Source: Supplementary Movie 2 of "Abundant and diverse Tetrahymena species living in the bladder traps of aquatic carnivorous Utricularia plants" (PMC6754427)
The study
The authors collect Utricularia, carnivorous plants that capture and digest small organisms in bladder traps, from sites in Taiwan. They examine the traps by light microscopy for ciliates, single-celled swimmers covered in cilia, and use COX1 gene barcoding to test which species, if any, belong to the genus Tetrahymena.

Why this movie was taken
It is part of the direct observation of wild-collected trap samples, before any culture. A single bladder trap is seen in one panel by transmitted light. The colours appear natural; no fluorescent marker or stain is mentioned. The Utricularia species is not stated for this movie, and neither are the magnification, scale, frame interval or real duration. There is no printed clock or scale bar in the frames shown.

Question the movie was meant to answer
What does the trap contain, does anything in or around it move, and if so, where and how in relation to the other contents?

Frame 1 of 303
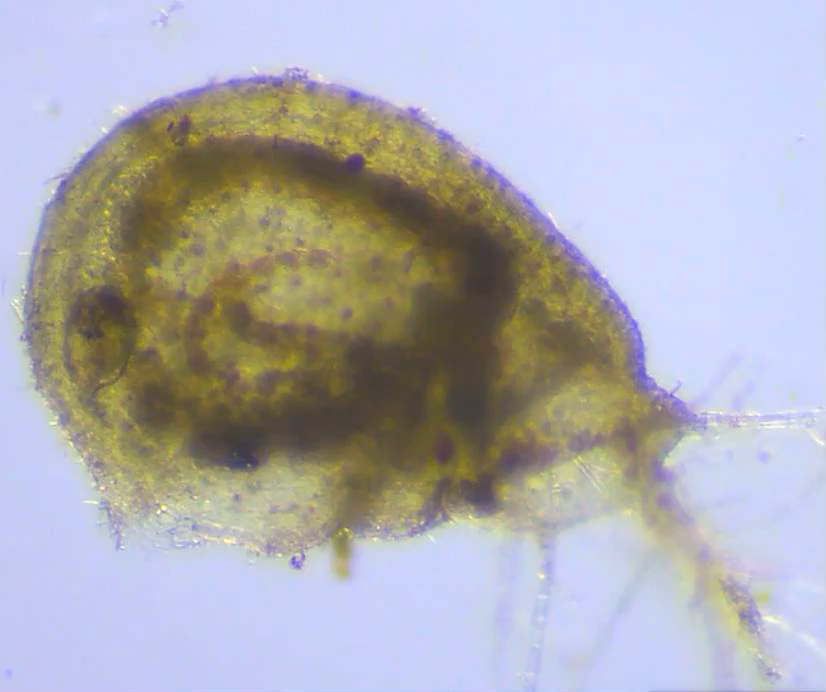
This is a Utricularia bladder, a hollow leaf-derived trap with a thin, living wall. The long, branched appendages at its narrow end are probably the antennae that flank the mouth and guide prey to it, so the trapdoor should lie just inside them. In other studies, glands pump water out of the lumen, the walls bow inward and store elastic energy, and a touch on the trigger hairs makes the door buckle open, sucking prey in within milliseconds. The door then reseals, and wall glands release enzymes and absorb the nutrients. Traps also house living microbes, including ciliates, which may graze bacteria and debris or help break down prey.

This trap has evidently already fed or gathered debris: dense, dark material curves through the lumen and thickens toward the mouth side. Near the rounded far end sits an oval body with a sharp outline and dark interior, possibly a small crustacean or its empty shell. A curved row of rounded bodies in the middle could be prey remains or gut contents. The small dots scattered over the wall are probably glands, and its yellow-green tint suggests it retains chlorophyll. One frame cannot show whether anything is alive; the movie tests whether swimmers move among these remains or prey still stirs.

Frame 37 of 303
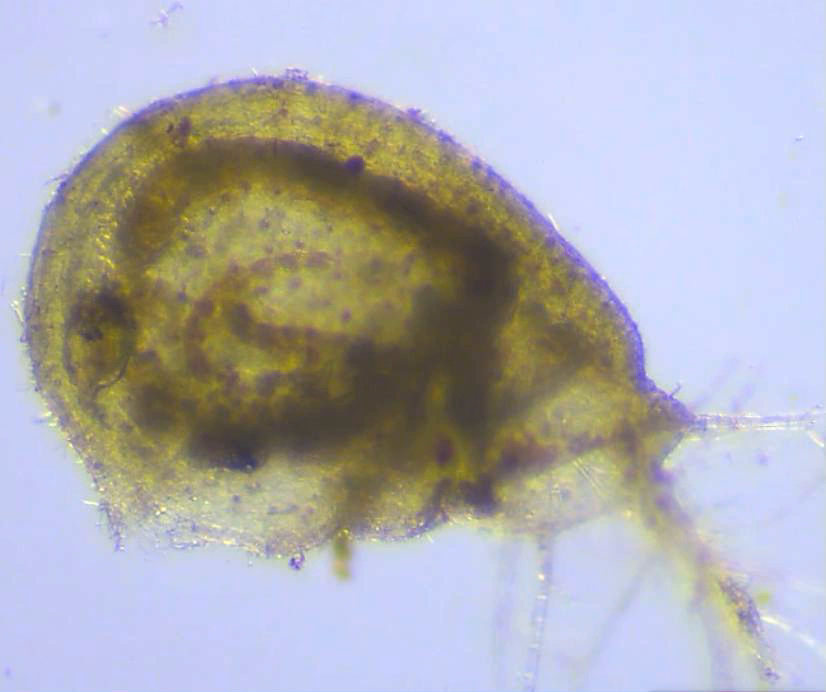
Small bodies are very probably moving inside the trap already, while the trap itself stays at rest. In the gap between its wall and the dark contents, just above the oval body, bright glints rearrange so fully that little of their starting pattern remains. The wall, its glands, the oval body and the row of rounded bodies keep their patterns. Weaker changes run along the inner margin of the dark band. Drift or refocusing would not scramble these patches alone. Late on, one slender streak holds together as it tilts, as an elongated cell might. Crowded ciliates grazing on bacteria around decaying prey are the likeliest cause; traps of U. reflexa can hold tens of thousands per millilitre [PMC6297986].

Outside, a bright body flashes through the water within a few frames, and almost at once a small elongated body settles against the wall beside the oval body. It stays there and turns, which suits a swimmer that has stopped better than debris, but no cilia are resolved.

The oval body neither shifts nor twitches, as expected of dead prey or a shell. The trap does not fire, but its side walls bow mainly along our line of sight, so an unchanged outline cannot exclude slow pumping.

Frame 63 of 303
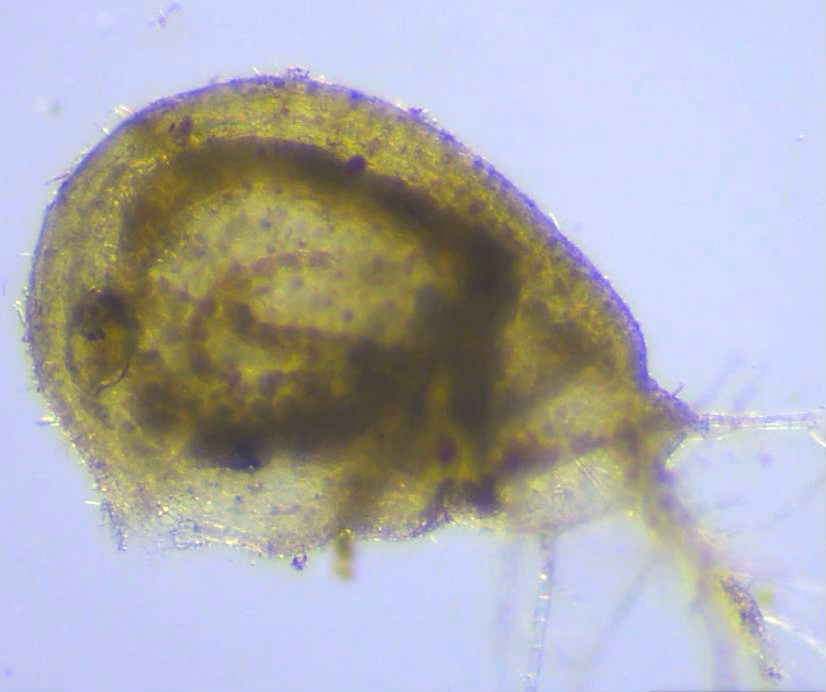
Small bodies keep moving in the gap between the trap wall and the dark contents. Near the rounded end, just above the oval body, bright specks along both edges of the dark band keep rearranging: individual glints appear, vanish or turn up in new places, while the wall glands, the curved row of rounded bodies and the oval body keep their arrangement. A small drift of the whole trap would carry everything together, so it does not explain this local reshuffling.

This strengthens the case for live swimmers. Ciliates could produce such glints as they turn and refract light, and the debris margin would offer them bacteria and prey fragments to graze. No cilia and no long swimming path can be followed, so the cell type is still a guess.

Outside, the elongated body stays against the wall beside the oval body and swings slowly, looking dark and short, then bright and rod-like by the end. It pivots without being carried off, as a cell resting on the surface would, though a fragment caught on a hair is possible. The oval body does not stir, and the trap neither fires nor visibly changes shape.

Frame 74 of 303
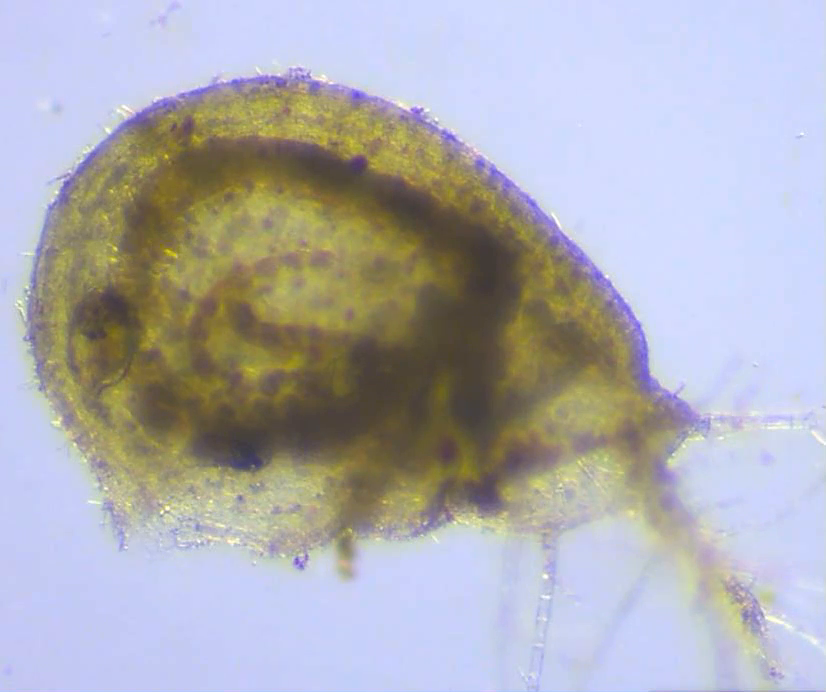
Activity continues on both edges of the dark contents, and it looks more like local turning or jostling than swimming across the trap. In the gap next to the wall, rows of small glints keep changing just above the oval body. On the inner margin, facing the clearer centre, a compact cluster of short bright streaks stands out by the end where only fainter glints were present before.

Ciliates browsing against debris could flash this way as they rotate, probably feeding on bacteria there. Fixed particles shaded by unseen swimmers would look similar in one spot, but they explain less well why the whole patch changes while its surroundings do not. No single body can be followed far, so neither cell type nor speed can be read.

The oval body, the row of rounded bodies and the trap wall stay put, so neither prey struggle nor firing explains the activity. Outside, the elongated body draws in until it lies close among the wall hairs beside the oval body, still not carried away.

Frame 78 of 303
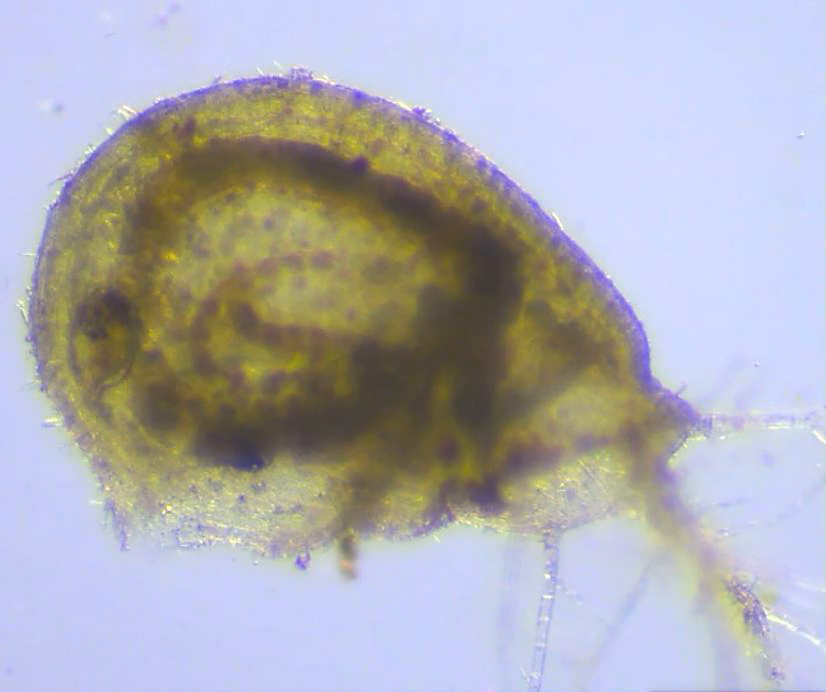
The small bodies at the debris margin keep shifting or turning on the spot. The compact cluster of streaks mouthward of the oval body breaks up within a few frames, leaving one or two softer glints in the same place. Glints also change in the gap between the dark band and the wall, so the activity is not confined to the inner margin.

Such an abrupt loss fits a group of refractile cells rotating out of the angle that catches the light, or slipping behind debris. Ciliates grazing on bacteria could do this, but no cilia or path is resolved. The image is slightly softer by the end, so some of the fading may be focus.

The oval body, the row of rounded bodies and the wall glands keep their places, and the trap neither fires nor visibly changes shape. The plant is therefore unlikely to be driving this flicker. Outside, the elongated body swings out from the wall beside the oval body again while its inner end stays close to the same spot, as a cell touching the surface might.

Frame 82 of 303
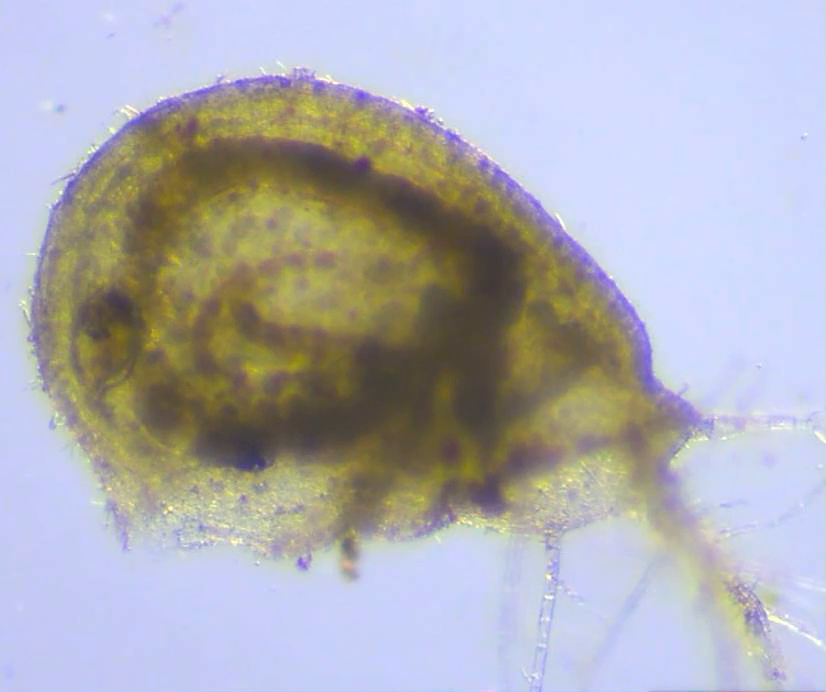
The small bodies at the debris margin are still turning or jostling in place, with no sign of directed swimming. The soft glint left mouthward of the oval body weakens, breaks into flecks and ends as one short, thin streak at nearly the same spot. A refractile cell rotating while it stays close to its food would look like this, and so would a fixed particle shaded by passing swimmers.

Between the dark band and the wall near the rounded end, short streaks and specks change as well, more than the wall and glands around them. That supports activity on the outer side too, although the whole image is softening, so part of the fading is focus. No ciliate can be identified by shape or path.

Outside, the elongated body turns from a bright rod pointing away from the wall to a dark body lying nearly along it, a quick change of posture at one place. The oval body and the row of rounded bodies stay still, apart from a slight drift shared with the whole trap. The trap neither fires nor visibly changes shape.

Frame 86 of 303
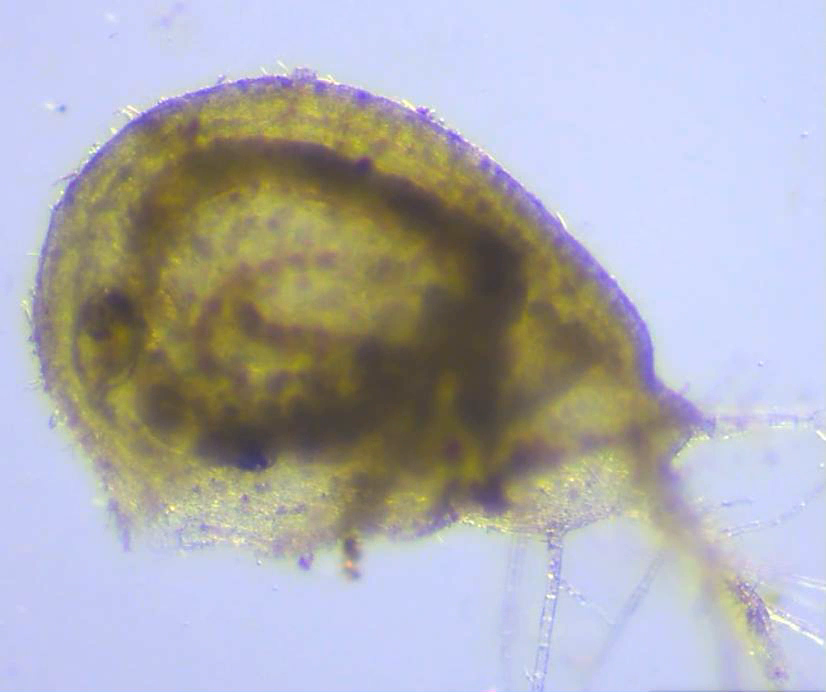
The trap remains at rest, and a change of focal depth now hides much of what its inhabitants are doing. The mouth-side wall, the door region and the bases of the antennae hold their shape, so the trap neither fires nor visibly pumps. Just inside the wall near the mouth, a dark patch gains clearer lobes but stays in place, as expected when focus shifts rather than when prey or debris moves toward the door.

The glints on both sides of the dark band near the oval body soften over the same interval, so their fading cannot be read as ciliates leaving or stopping. They still change somewhat more than the wall and the oval body, which blur too, so some movement probably continues. Swimmers may be grazing within the debris, but none is resolved.

Outside, the elongated body rests against the wall beside the oval body, lying nearly along it, with a clear dark edge and a paler middle. That suits a small rounded or spindle-shaped cell, though shape alone cannot identify it. The oval body and row of rounded bodies remain still.

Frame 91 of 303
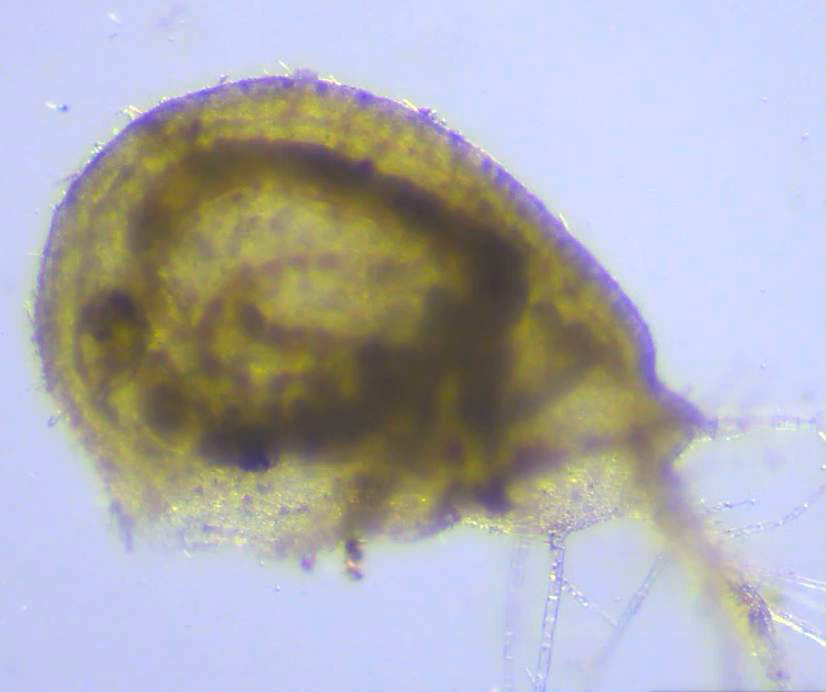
The trap stays at rest, and focus keeps drifting away from its contents. The mouth-side wall, the lobed dark patch inside it and the dense contents keep their arrangement and shift together with the antennae toward the mouth side, as expected if the whole trap or stage drifts. Firing should jolt the contents, and that does not happen.

In the pale tissue below the mouth, fine grains and thin streaks change in clarity but hold the same pattern relative to the appendage rooted there. They are probably wall cells, small glands or attached particles passing through focus.

The oval body and row of rounded bodies show no movement of their own. Glints between the dark band and the wall still change a little more than their surroundings, but blur makes this weak evidence, and stillness this brief could not rule swimmers out. The elongated body outside remains against the wall beside the oval body and tilts slightly without leaving.

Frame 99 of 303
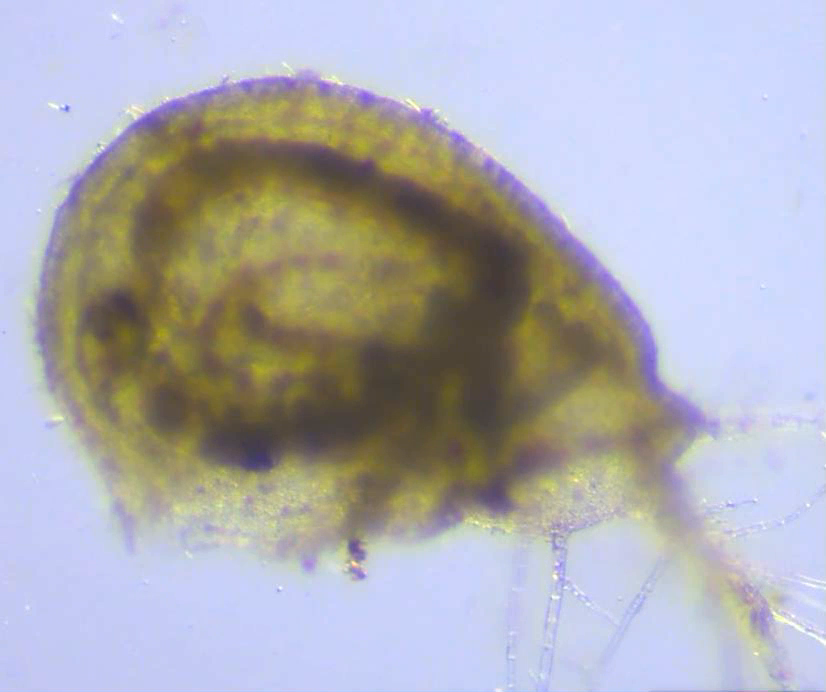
The trap stays at rest, but a small body outside it is still turning. The elongated body against the wall beside the oval body swings from dark and oblique to a bright rod pointing outward, while the wall next to it keeps its place. A cell resting on the trap and pivoting could do this; a fragment hinged on a hair is still possible.

The wall, oval body and antennae shift by the same small amount, as expected from drift of the whole trap, and the wall keeps its outline, so the trap neither fires nor measurably pumps.

Just beside the oval body, one refractile patch persists throughout, softening and brightening slightly without leaving its spot. That favours something fixed, such as a prey fragment or debris grain, for this patch alone. It does not explain the glints that rearrange elsewhere along the dark band, which are now mostly blurred.

The oval body's outline and the fine hairs on the outer wall blur together, so focus has shifted, and the oval body's changed look is not a twitch. Ciliates in the debris remain likely but unresolved.

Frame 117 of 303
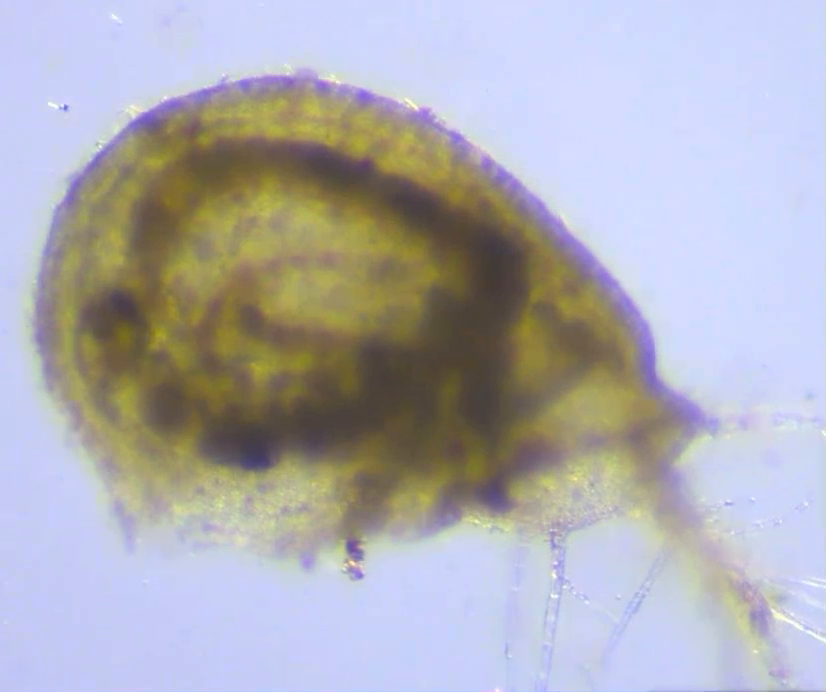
The trap remains at rest, and blur now hides most fine movement in its contents. The wall keeps its outline and its spacing from the dark band, so the plant neither fires nor measurably pumps.

Elongated shapes running along the wall near the rounded end look clearer without changing their arrangement. These are probably wall cells. The fine glints of the gap beside the dark band are largely lost, so this interval cannot test whether they move.

Outside, the elongated body beside the wall looks bright and rod-like at first, then shrinks to a small glint and is nearly lost in the blur. Turning end-on would do this, as would leaving the focal plane, so its fate is open.

The oval body shows a dark cap and a paler interior, both fixed in place. Such uneven contents could belong to partly digested prey or an almost empty shell, but a quiescent animal is not excluded. The refractile patch beside it also persists, as lodged debris would. Any ciliates among the remains are unresolved.

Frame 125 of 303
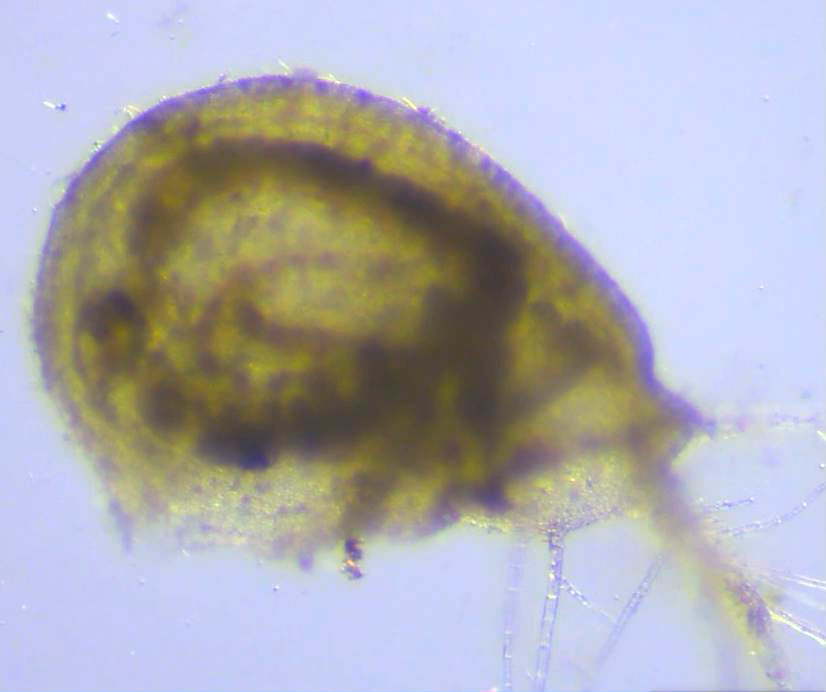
The trap stays at rest, and its contents are too blurred for their small-scale movement to be judged. The wall keeps its outline and the mouth region its shape, so the plant neither fires nor measurably pumps, and the oval body with its dark cap does not stir.

Fine detail returns abruptly early in the interval across trap, water and appendages alike. A refresh of the compressed video explains such a single step better than biology, so the antennae are not bending or growing. Their side branches now look jointed or beaded, which fits bristles built from cells joined end to end, though filamentous algae or attached microbes could look similar.

Small specks in the surrounding water appear at the same step and then stay put, so they are probably particles resting on the glass. By contrast, a small dark body is visible against the wall slightly nearer the pale lower side than the elongated body last seen there. It may be the same body after a short move along the wall, but the blur breaks the path.

Glints beside the dark band still differ more than the wall does, yet ciliates there can be neither shown nor excluded.

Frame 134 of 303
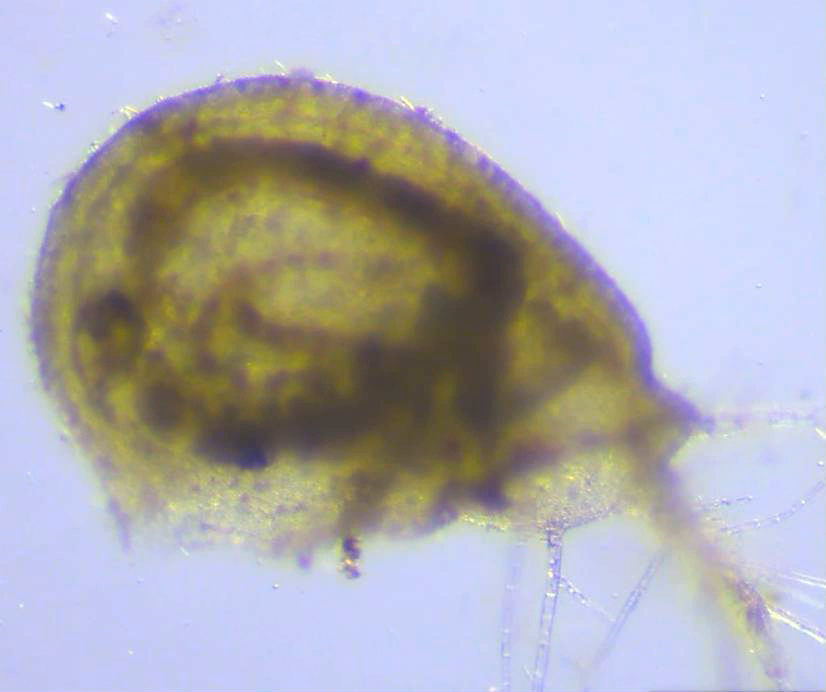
The trap stays at rest, and none of its large contents moves on its own. Its wall keeps the same outline and spacing from the dark contents, so it neither fires nor measurably pumps, and the oval body and row of rounded bodies remain still. Blur still prevents a fair test of the small glints beside the dark band, so swimmers there are unresolved, not excluded.

Just inside the mouth, a straight oblique edge separates the shaded contents from a paler wedge of tissue. It could belong to the door or to the thick threshold on which, in other studies, the door rests, but it could also be a fold of wall. It holds its shape and angle throughout, so if it is part of the entrance, the entrance is not opening.

The trap, its bristles and the specks in the water share one tiny shift, which supports the earlier reading that these specks rest on the glass rather than swim. The small dark body against the outer wall near the oval body stays close to its place and gains a paler side, so it may be tilting there.

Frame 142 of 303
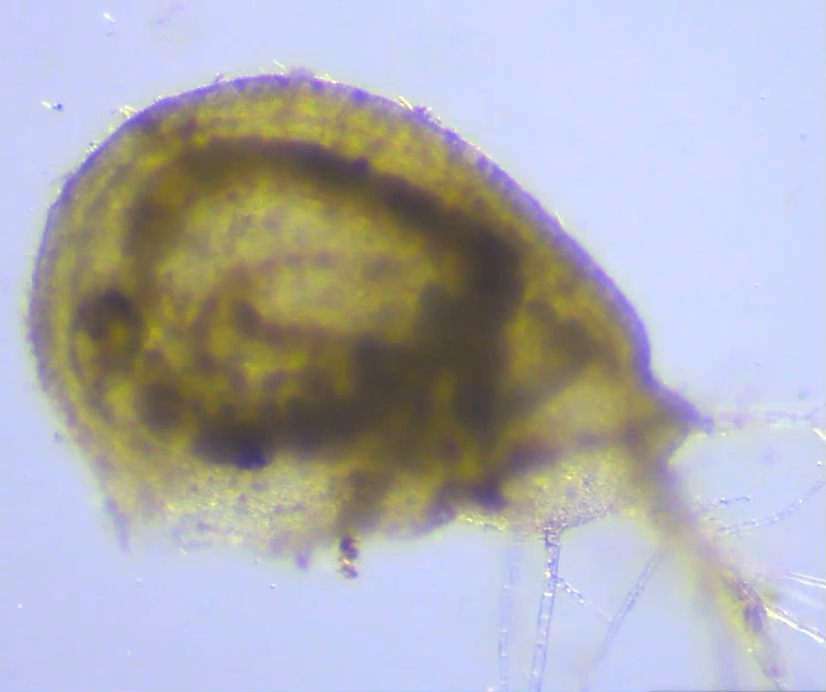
The trap remains at rest, and its large contents make no movement of their own. The wall, oval body, bristles and specks in the water shift together by a tiny amount, so the whole preparation or the view has drifted. The wall keeps its outline and its spacing from the contents, and the oblique edge inside the mouth holds its angle, so there is no sign of firing, door opening or measurable pumping.

The oval body keeps its dark cap and pale interior patches in the same arrangement. A live crustacean might be expected to beat its limbs or shift its gut contents, so this continued stillness modestly favours dead prey or a shell, though a resting animal or an egg remains possible. The refractile patch beside it flickers slightly but stays put, as lodged debris would.

The small dark body outside the wall also holds its place. Fine detail is smoothed in much of this interval, so the quiet along the dark band is not evidence that its inhabitants have stopped.

